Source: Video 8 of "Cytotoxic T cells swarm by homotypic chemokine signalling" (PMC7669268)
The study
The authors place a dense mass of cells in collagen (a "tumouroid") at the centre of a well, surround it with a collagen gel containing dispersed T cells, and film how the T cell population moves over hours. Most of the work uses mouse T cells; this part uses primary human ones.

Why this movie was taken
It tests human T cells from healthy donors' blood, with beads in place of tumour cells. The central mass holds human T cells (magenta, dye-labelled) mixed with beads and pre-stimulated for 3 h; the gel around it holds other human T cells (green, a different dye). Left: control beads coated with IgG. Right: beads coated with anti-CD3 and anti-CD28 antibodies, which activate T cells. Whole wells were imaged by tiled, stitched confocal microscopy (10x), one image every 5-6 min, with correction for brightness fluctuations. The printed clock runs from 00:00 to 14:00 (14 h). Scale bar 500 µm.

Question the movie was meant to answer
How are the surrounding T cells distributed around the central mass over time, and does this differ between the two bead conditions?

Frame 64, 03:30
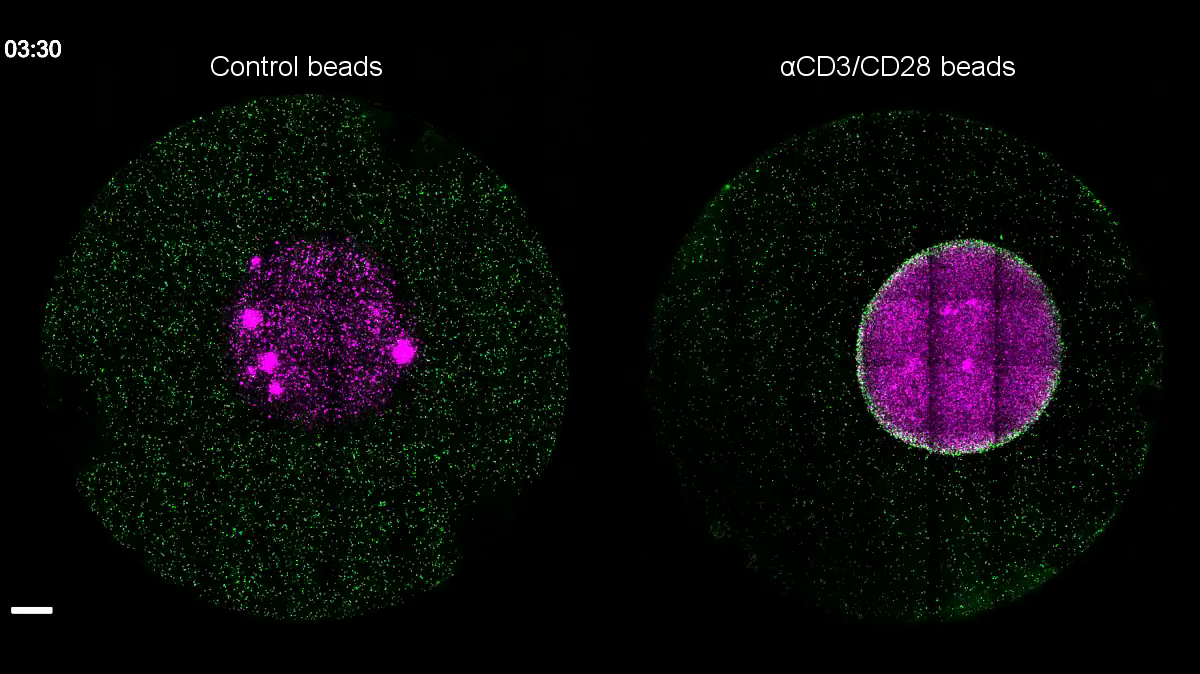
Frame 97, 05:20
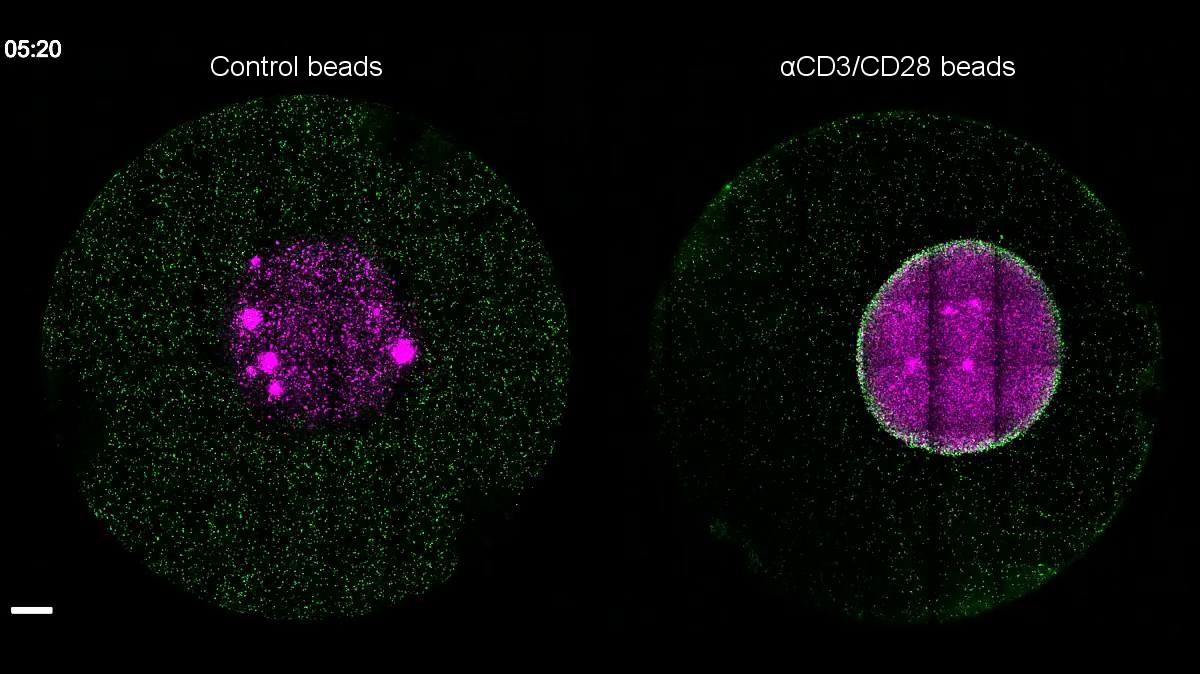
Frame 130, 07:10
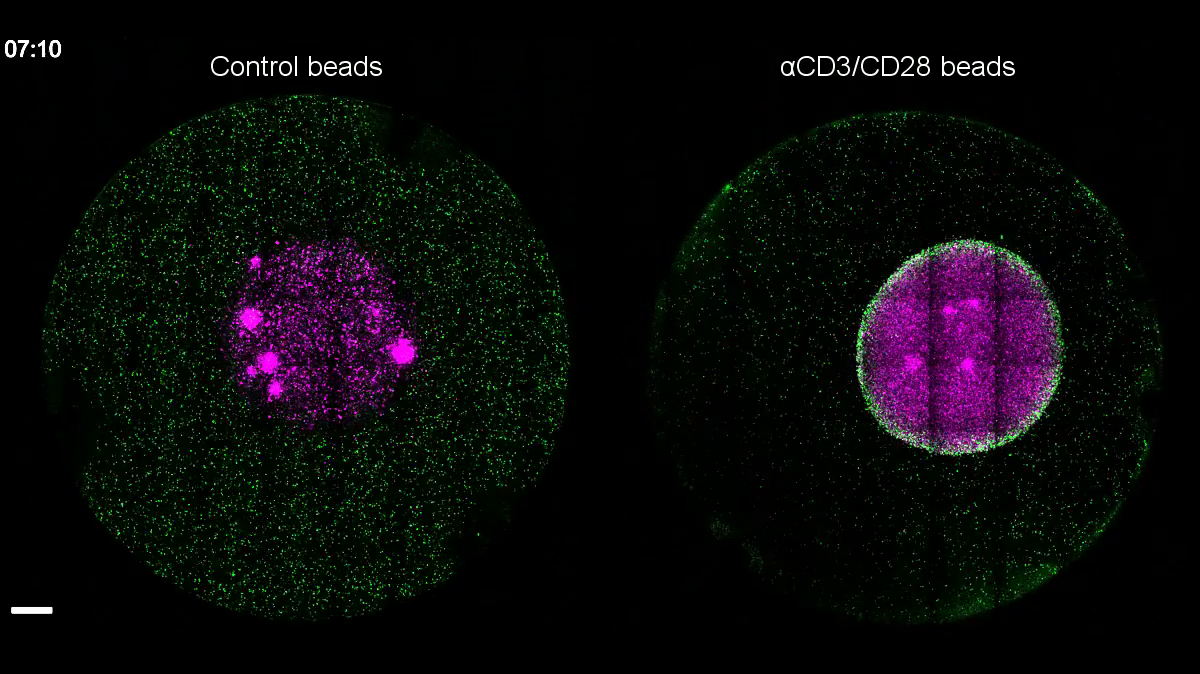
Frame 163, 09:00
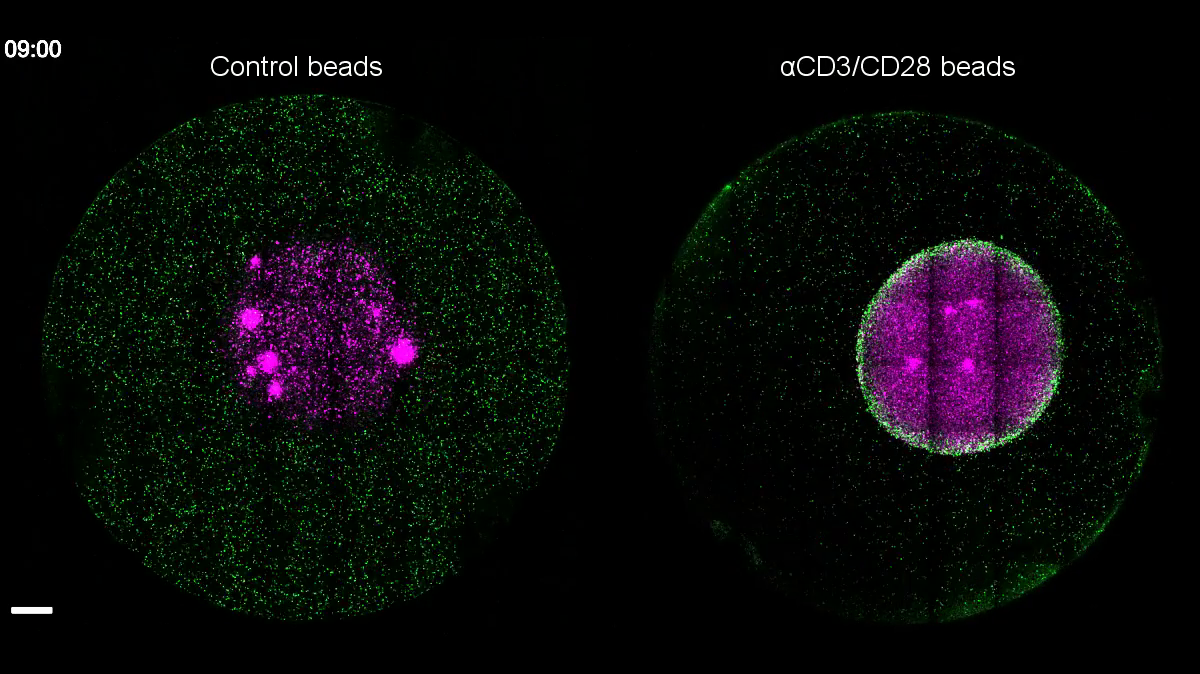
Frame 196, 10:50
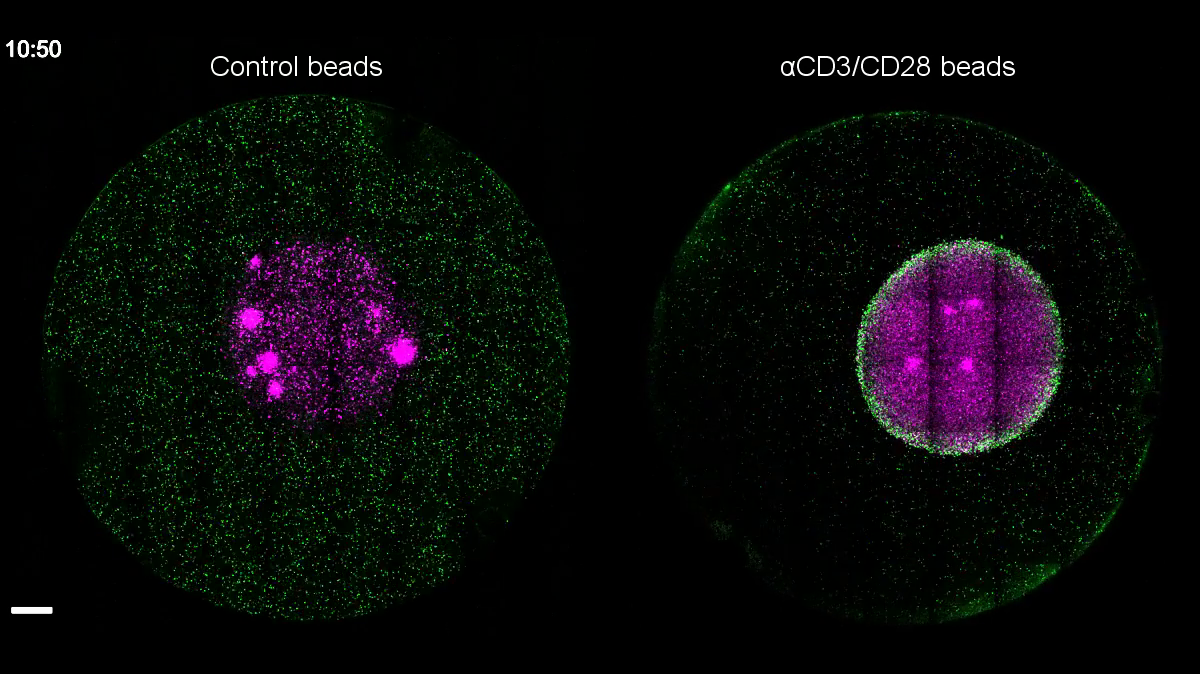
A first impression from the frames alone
Recruited T cells enter the margin slowly and hardly reach the core. The frames show the band widening inward while the outline of the mass stays fixed. The notes put its inner half-height at about 90-110 µm early and about 160 µm at the end. Free T cells in collagen crawl far faster than this advance. Inference: cells may arrest on activated neighbours or beads, be slowed by packing, or lose direction where chemokine is uniformly high. A self-made barrier of this kind would limit access to the core even without tumour cells. Reduced optical detection inside a dense mass could exaggerate the exclusion.

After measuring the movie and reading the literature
Arriving T cells fill the rim, not core
In one filmed well, human T cells drawn to a ball of activated T cells and beads piled up in its outer rim and spread inward only a few hundred micrometres in 14 hours; why they go no deeper was not tested.

The cause of the shallow entry was not tested: the movie allows no single-cell tracks, has no density-matched inactive mass, and includes no cells unable to bind the beads. What follows on mechanism is inference.

The observation itself holds in the one activated human well. Outer T cells collect just inside a mass whose outline does not move. Their half-height depth grows from about 90 µm at 3.5 h to about 150 µm at the end, and the 10% edge reaches about 370 µm. Bright cells appear progressively deeper, but beyond 700 µm they stay at one or two per mm². From 9 to 12.7 h total green is roughly flat while the band deepens, suggesting inward movement, though brightness correction makes totals approximate.

The speed argument needs correcting. A cell that turns at random does not advance at its crawling speed. If the band is read as a random walk, it spreads at about 22 µm²/min, and a population wandering at that rate would leave the core empty after 14 h with no barrier at all. Linear growth fits as well, so the law is unsettled.

A second measurement leans towards arrest. The fine pattern of the rim keeps about 0.7 of its correlation for half an hour and 0.6 for an hour, far more than simulated cells at 22 µm²/min. But fixed patterns also appear inside the control mass and in the core haze, so leakage from immobile magenta cells supplies an unknown share, and no simulated mixture matched the whole decay.

A third goes against a barrier made by activation: the control mass is barely entered either, with about 50 bright spots per mm² in its margin against about 120 outside, unchanged over 14 h. Packing is therefore a serious rival.

Across four movies, 3 of 5 activated or cognate wells keep a nearly empty core and 2 of 5 admit cells deeper; 0 of 3 control wells form a band. The paper's mouse bead experiments are the most telling: bead-binding cells stay near the edge, while non-binding cells recruited by activated CTLs reach the core. So an activated mass need not bar entry, and engaging it may. In Video 8 every newcomer can bind the beads.

The spread is already visible in Fig 6D and plotted in Fig 6E, though the text passes over it. Depth is approximate, since one low-magnification plane was imaged beneath an overlaid gel. The useful next step is to surround the same human mass with cells the beads cannot engage, or block TCR signalling late, and see whether the band deepens.

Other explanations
1. Ordinary undirected spreading, no barrier (20%). For: a uniform D of 22 µm²/min gives the observed depth and an empty core at 1.25 mm radius; the paper reports loss of directional bias near the source. So front speed versus crawling speed does not show arrest. Against: rim texture persistence, with the leakage caveat.
2. Packing or dense-matrix resistance (25%). For: the control mass, without activation, is hardly entered either: bright spots 46 to 51 per mm² at 0-100 µm and 7 to 15-33 in the core, against 131 to 119 outside; CTL motility falls in dense collagen (PMC8416057). This goes against a barrier made by activation. Against: gBT1 cells fill a mouse bead-CTL mass. The two masses here differ in magenta profile, so density is not matched.
3. Optical shading or cells on the sloped top of the drop (5%). For: single 10x/0.30 plane, outer gel cast on top. Against: haze and magenta cells visible across the core from frame 1.
4. Dye leak or crosstalk: plausible for haze, not for bright spots that appear deeper with time.

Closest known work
Nearest, opened: PMC7669268, the source. Same: the inward band is plotted in Fig 6E, and bead-binding mouse cells stay shallow while non-binding ones go deep (Fig 1 supp 1). Left as new: only the numbers for the human well and the unproven two-mobility reading.
PMC8416057 (passages opened): human CTLs are slower and less persistent in dense collagen; no activated mass.
PMC13742771 (abstract-level preprint opened): slow-dissociating CAR binding goes with poorer tumour infiltration.
PMC2118741 (Boissonnas 2007), PMC2268880 (Breart 2008): likely in vivo parallels, not in the open collection, so untested.
PMC12839577: search listing only.

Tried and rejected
Shrinkage or drift: outline fixed. Saturation: about 1%. Tile shading: quadrants agree. New arrivals alone: total roughly flat from 9 to 12.7 h while depth grows, subject to brightness correction. Clock-pixel duplicate detection failed, redone by frame difference. Radial gradient faking persistence: removed, result held. L versus L² growth: undecidable. Leakage as a source of persistence: not removed.

